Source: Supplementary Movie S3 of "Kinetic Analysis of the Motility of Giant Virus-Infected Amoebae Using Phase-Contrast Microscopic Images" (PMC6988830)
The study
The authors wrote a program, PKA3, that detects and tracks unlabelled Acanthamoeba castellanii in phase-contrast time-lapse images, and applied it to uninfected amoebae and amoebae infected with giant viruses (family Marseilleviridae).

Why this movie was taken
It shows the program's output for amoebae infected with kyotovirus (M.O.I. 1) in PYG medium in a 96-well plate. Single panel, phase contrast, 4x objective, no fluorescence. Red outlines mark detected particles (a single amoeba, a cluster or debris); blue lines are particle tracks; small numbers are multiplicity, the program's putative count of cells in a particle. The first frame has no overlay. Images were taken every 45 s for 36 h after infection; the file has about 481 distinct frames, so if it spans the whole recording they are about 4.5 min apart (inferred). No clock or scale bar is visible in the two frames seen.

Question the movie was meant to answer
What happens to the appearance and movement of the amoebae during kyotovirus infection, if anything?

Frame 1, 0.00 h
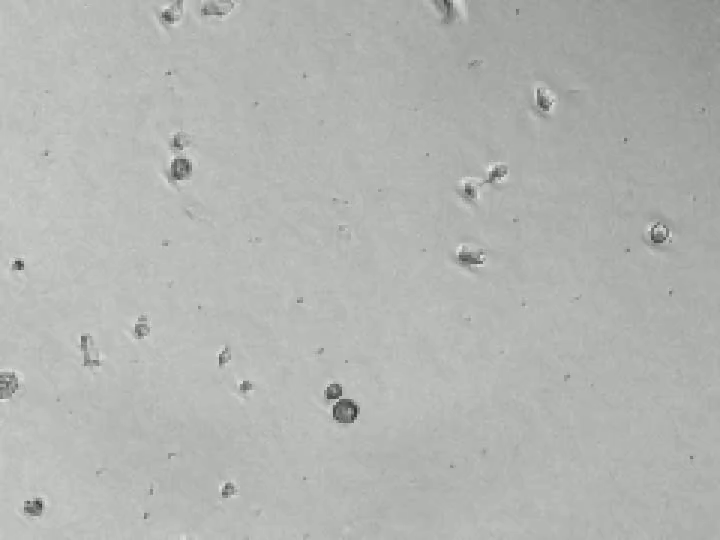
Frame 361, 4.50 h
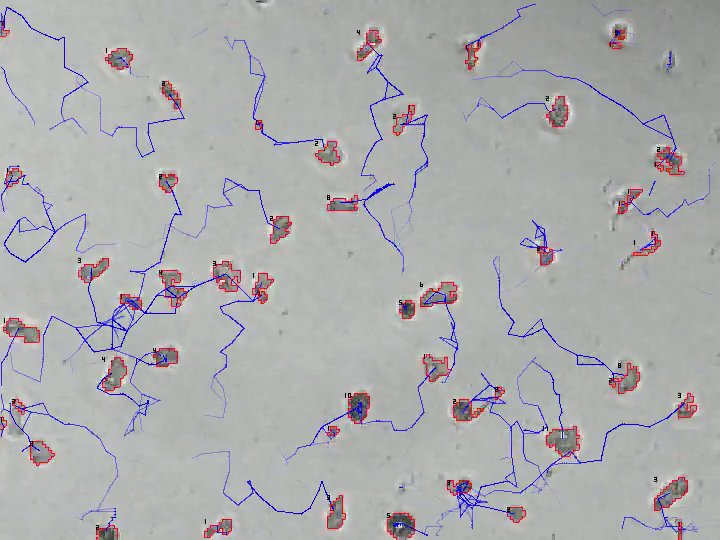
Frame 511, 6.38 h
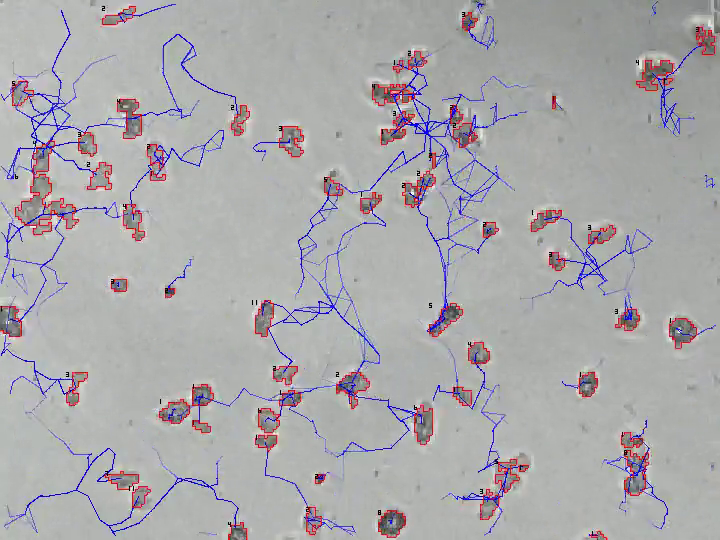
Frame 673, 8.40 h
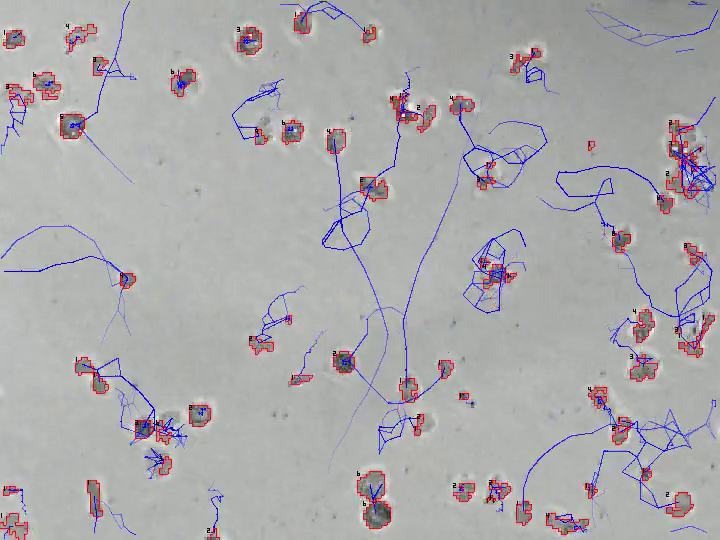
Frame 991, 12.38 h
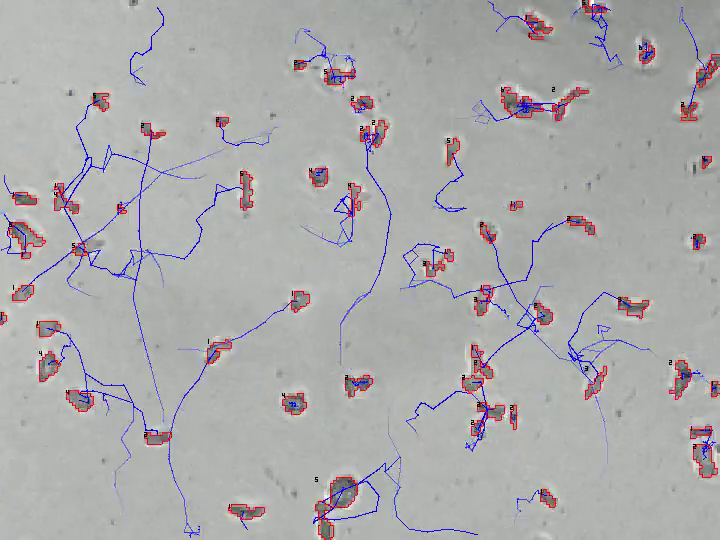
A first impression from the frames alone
Amoebae round up and stop nearly together at about 7 h, then recover. Seen: at 7.20 h most cells are compact with very short tracks. Long tracks are present at 6.38 h and again by 8.22 h. The earlier notes measured track length per cell at little more than a third of its 5 h value and found no such dip in the uninfected movie. Inference: asynchronous uptake at a multiplicity of 1 should blur any viral stage in time, so a near-synchronous, reversible stop is odd. It could be a shared early viral stage, a diffusible signal from the first infected cells that also reaches uninfected neighbours, or a well-level disturbance such as temperature, focus or plate handling. The diffusible signal is the most novel option, because it would mean a population response rather than single-cell pathology.

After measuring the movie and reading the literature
Infected amoebae slow and round up, then recover
In one filmed field, amoebae given a giant virus slowed to about a third of their speed and became rounder about seven hours later, then regained most of their speed by nine hours; the authors already report such a dip, at about ten hours, and why the times differ is not settled.

What cannot be tested comes first: nothing here separates infected from uninfected cells, there is one kyotovirus field, and the authors' replicate figure could not be displayed. Cause and mechanism therefore stay open.

In that field amoebae crawl normally for about six hours. Then, within half an hour, they slow sharply: the median step over 3.75 minutes falls from 29 to 9 pixels, cells become rounder, and the nearly stationary fraction rises from 10% to 36%. By nine hours speed is mostly restored, at 25 pixels. They do not all stop, and the left of the field lags behind the middle and right. The one uninfected well shows no dip. The observation is confirmed in 1 of 1 kyotovirus movie.

It is not new. The source paper says kyotovirus-infected cells shorten their steps and lengthen them again 'at about 10 h', and that another sample did the same; Figure 3B plots it. A follow-up reports a transient rise in kyotovirus movement, and marseillevirus makes amoebae retract and round within hours.

One mismatch remains. The movie dips at 7 h, to a third; the plotted dip is at 10 h and shallow. The movie is very probably a cut-out: its frames match Figures 2B and 2E, labelled 240x180 crops, and the hokutovirus movie is exactly such a crop of a 960x720 field. If Figure 3B averages the full field, places may dip at different times. The only full-field movie, one hokutovirus well, shows staggering: 12 of 12 regions slow, between 6 and 9.5 h, with timing shared between neighbours beyond chance.

Several measurements go against a tidy story. Hokutovirus recovery is only partial; its crop does not recover by 9-10 h and scarcely rounds temporarily. The pattern is patchy, a plane explaining at most 30% of timing, and earlier slowing in denser places is confounded with position. Particle number rises before the kyotovirus dip and size falls after it, so a burst of division was not excluded.

My reading is an infection-associated temporary slowing, roughly simultaneous locally and probably staggered across the well. Uneven virus delivery or local spread would suffice. A signal acting on uninfected cells is neither shown nor excluded, and it is not stated that the wells were filmed in one run.

A caution about the paper: the dip is under 'Kyoto' in Figure 3B but under 'Hokutovirus' in Figure 5B, and the hokutovirus full field itself dips near 10 h. Curves may be swapped or wells may differ. A full-field kyotovirus recording would help settle both.

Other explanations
1. Diffusible factor halting uninfected neighbours (about 8%). Test needed: conditioned medium or an infection reporter; not available. For: most cells affected at nominal MOI 1; earlier drop in denser tiles of the hokutovirus well (rho=-0.42, p=0.003, a check, tiles not independent); the follow-up paper speculates about released compounds. Against: density is confounded with position. 2. Well-level disturbance such as temperature, handling or focus (about 12%). Test needed: a control known to be filmed in the same run; the paper says wells can be imaged in parallel but does not say these were. Against: none in the control, 2 h recovery, rounding, staggered regions in the hokutovirus well. 3. Tracking or overlay artefact (about 3%). Against: re-linking shows the dip, but outlines are still PKA3's. 4. Synchronous division (about 7%). For: particle count rises before the dip (39 to 51, 5 to 6.5 h) and median area falls after it (432 to 335 px). Not tested by following dividing cells. 5. A viral stage at 7 h everywhere in this well, with Fig. 3B from another well or mislabelled: not excluded; it would also explain the 7 h against 10 h mismatch.

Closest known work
PMC6988830 (source, opened) is nearest: same virus, same dip and recovery, average at 10 h; it says the authors saw it in a second sample. What is left as new is only the 7 h timing with temporary rounding in this crop and, for one hokutovirus well, staggered regional timing. PMC8552732 (opened, text only): kyotovirus at MOI 1, 10 and 100; transient increase in moving distance before decline, faster-than-expected effect at MOI 1, speculation about a released compound or multi-virus vesicles; no earlier dip or regional timing in the passages read. PMC9769910 (opened, passages): marseillevirus acanthopod retraction and rounding by about 4 h; no recovery in the passages read. PMC7966940 (opened, passages): hokutovirus particle size with PKA3; no motility dip in the passages read. PMC6336878, PMC11285858, PMC10100661: search openings only.

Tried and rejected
Overlay artefact: disfavoured by independent linking. Illumination step: mean and texture change smoothly. Event also affecting the control: none in Video 2, though the same run is not certain. Clean straight front in Video 1: rejected, since a plane explains 21-30% of timing and regions are patchy. Within-crop gradient in Movie 3 (permutation p=0.016): treats repeated links of the same cells as independent, so only suggestive. First segmentation run returned nothing and was rerun lighter. Video 1 steps are capped at 20 px per 3.75 min: useful for shape, not absolute speed.

